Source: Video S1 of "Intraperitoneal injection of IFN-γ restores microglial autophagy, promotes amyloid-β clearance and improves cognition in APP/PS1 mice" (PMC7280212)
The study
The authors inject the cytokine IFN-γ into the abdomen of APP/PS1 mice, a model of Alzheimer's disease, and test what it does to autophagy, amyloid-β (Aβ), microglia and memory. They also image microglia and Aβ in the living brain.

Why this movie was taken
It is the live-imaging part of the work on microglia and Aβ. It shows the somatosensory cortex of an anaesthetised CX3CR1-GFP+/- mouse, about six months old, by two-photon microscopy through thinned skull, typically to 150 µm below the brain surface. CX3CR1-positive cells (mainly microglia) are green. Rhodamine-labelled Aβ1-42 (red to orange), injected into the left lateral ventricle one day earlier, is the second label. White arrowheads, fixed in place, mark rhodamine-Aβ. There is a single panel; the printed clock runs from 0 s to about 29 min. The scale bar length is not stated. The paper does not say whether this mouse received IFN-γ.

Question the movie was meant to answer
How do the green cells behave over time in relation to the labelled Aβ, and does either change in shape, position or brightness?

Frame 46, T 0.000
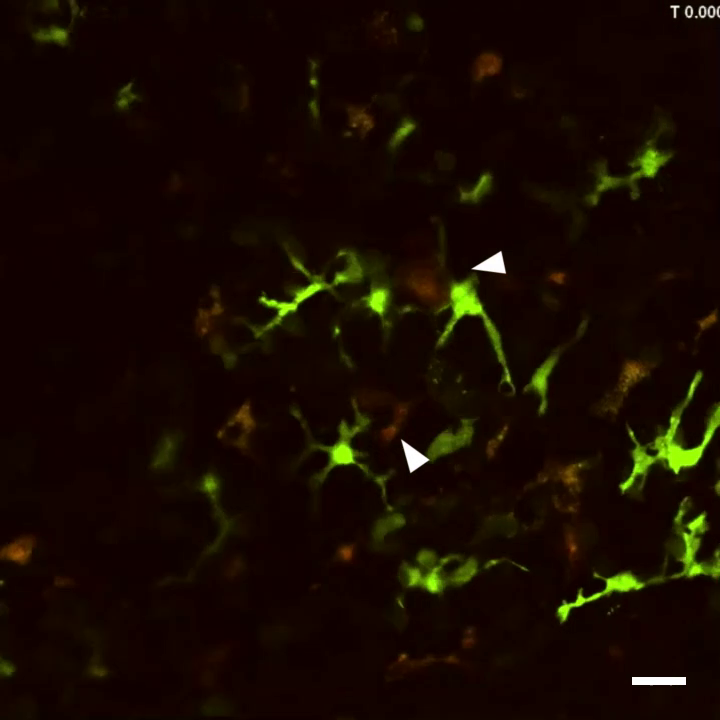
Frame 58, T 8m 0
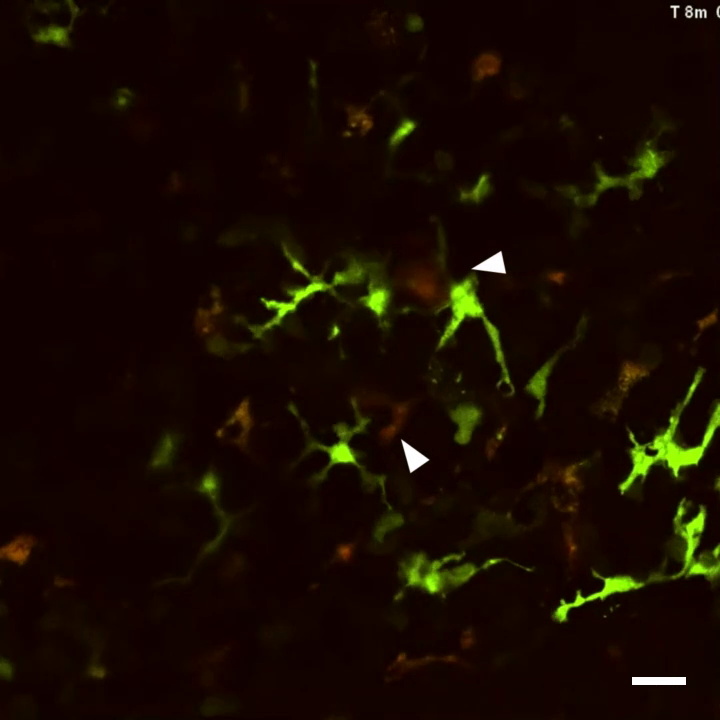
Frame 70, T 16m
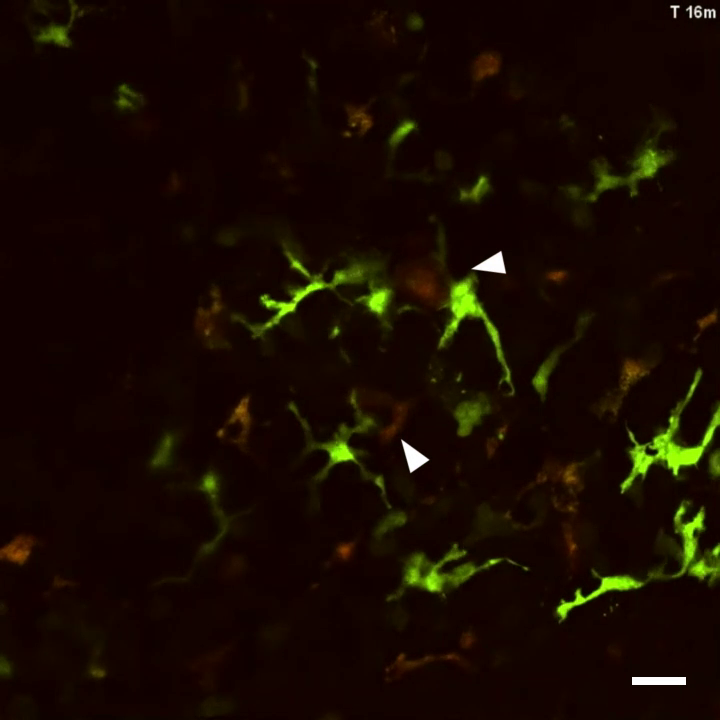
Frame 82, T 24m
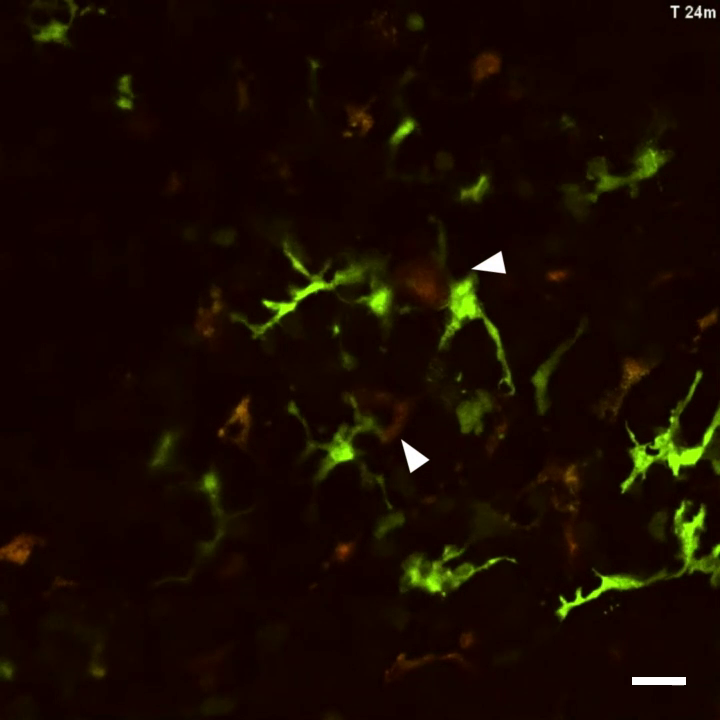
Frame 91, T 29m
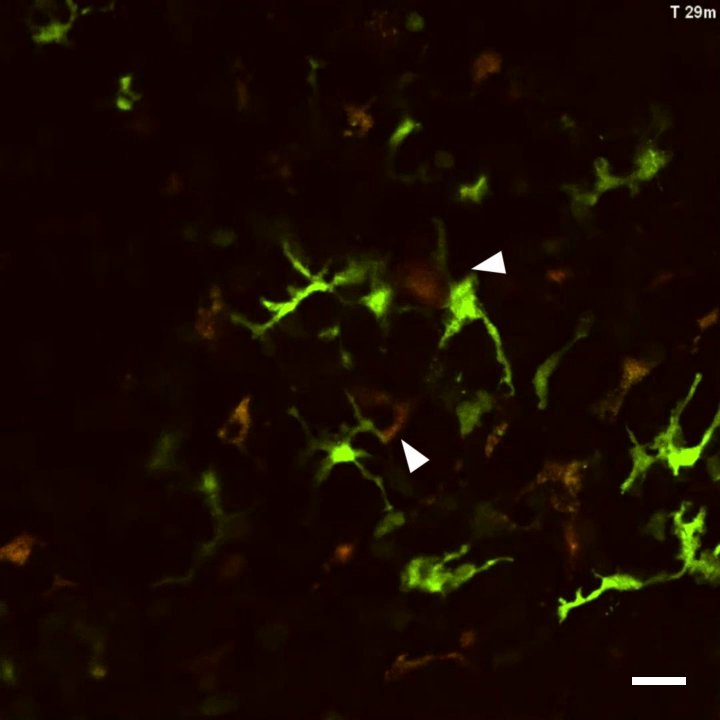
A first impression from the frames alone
A microglial arm holds a small, almost closed ring at its tip for a whole recording, without visible Aβ inside. Seen: in the second recording this branch ends in a ring with a dark centre, which keeps its size and place to the end. Late in the first recording (about frames 37-45) the same tip looks slightly forked, so the ring may have formed from the fork between the recordings, or may simply have come into focus. Known: microglial process tips can form bulbs and phagocytic cups, and many tips turn over within minutes. Inference: a ring that neither closes nor opens for about 29 min does not fit fast engulfment. It could be a stalled cup, a pouch holding an unlabelled object, or a loop around a neurite, synaptic element or fine vessel.

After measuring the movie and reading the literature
A microglial arm tip holds a stable ring
In a living mouse brain, one arm of one immune cell ends in a nearly closed ring about 5-6 micrometres wide that stays in place for a 29-minute recording with no visible labelled amyloid inside; whether it is a small engulfment pouch or only a loop cannot be told from this movie.

Microglia probe the brain with branches whose tips can open into cups, swell into clubs or close around debris as pouches. Here one branch ends in a ring that hardly changes through the second recording.

What cannot be settled comes first. There is one plane, no label for contents, vessels or nuclei, and no stated interval between the recordings. Pouch against loop, contents, and time of formation are therefore untested.

What is seen: one ring, on one tip of one cell. It is present in all 46 distinct frames, with a weaker rim in one. It is about 5.6 µm rim to rim with a lumen of about 3.5 µm. Its centre and radius hold within a few pixels, and image drift is below one. The lower-left wall is always weak, so it is nearly closed only. The lumen holds no visible rhodamine: after bleed removal it is 13 against a background of 17, while the same measure finds 32 red bodies of 23 or more. Raw red rises slightly in f78-84 together with green, as bleed would. Among 95 detected branch ends, it is the only isolated end ring by eye, although holes in thick cells score higher.

Formation between recordings is not shown. Late in recording 1 the bead, right arm and a faint left shoulder already lie where the ring's shoulders appear. The rest of the field drifts toward recording 2, and shaft and rim area brighten alike at the splice. Coming into the plane is simpler, but display also changed there and rim brightness does not track the field.

The leading reading, about even odds, is a section through a terminal pouch with unlabelled contents. The paper's Fig. S6 shows rounded bodies of about 3-6 µm at or near branch ends, uncommented, in a different mouse line. The constant gap counts against a closed pouch, and a loop of two branchlets remains a serious rival.

The argument that 29 minutes is too long is only partly sound. Cups in spinal cord slices last 5.6-8.5 minutes on average (PMC7250868), but ball-and-chain pouches in hippocampus are reported to clear within 1.5 hours (PMC4881984). "Stalled" is thus unsupported rather than excluded.

Video S2 shows small solid bulbs and no clear tip ring; it is no control. The paper passages read do not mention the ring. It is one clear example of a familiar structure; a z-stack with nuclear and vessel labels would decide.

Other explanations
1. Two branchlets curving around something, or a loop/crossing at different depths (about 30%). For: constant gap; two arms from one bead. Against: smooth even curve, constant radius. Not separable in one plane.
2. Hook around a capillary or neurite (about 12%). For: 3.5 µm lumen, stability. Against: no vessel continuation in stretched means, but that test has no positive control, so it counts little.
3. A true stalled cup (about 6%). For: outlasts the mean 5.6-8.5 min of cups in cord slices (PMC7250868); gap stays open. Against: single ring, start and end not seen, different tissue.
4. Optical or display artefact (about 2%). Against: all 46 frames, both colour channels, only one tip. Rim brightness does not follow whole-field or shaft brightness (r=0.17, 0.01), which gives no sign of frame-wide scaling, but nor does it support focus as the cause of rim fluctuation.

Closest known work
Nearest: PMC4881984 (passages opened): enclosed 3-D microglial pouches at terminal or en passant branches (ball-and-chain) around apoptotic cells, clearance under 1.5 h. Same: pouch-like form on a terminal branch, compatible lifetime. Differs: hippocampus, cargo stained.
PMC7250868 (passages opened): CX3CR1-GFP two-photon in spinal cord slices; claw-like cups at process ends, mean life 5.6 min (control) or 8.5 min (injured), a few very slow, and club-like endings of unknown meaning. Differs: slices, cord, shorter.
PMC4553390 (passages opened): zebrafish bulbous tips with phagocytic cups; engulfment about 27 min.
PMC10952742, PMC12216979 (not opened, listing only): microglia on pericytes/capillaries.
Left as new: only one in vivo cortical example with a 29-min record of constancy.

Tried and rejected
An unmasked ring detector was captured by arrowheads and scale bar. The masked one and the branch-end census find the ring, but also holes in thick cells that score higher, so the score alone cannot define a ring. A first red control used hand-placed points that missed the red bodies (19-23, near background); it was replaced by automatic detection. No vessel was seen entering the ring, without positive control. Ten title/abstract searches found no report of tip-ring duration in living cortex, which is weak evidence of absence.

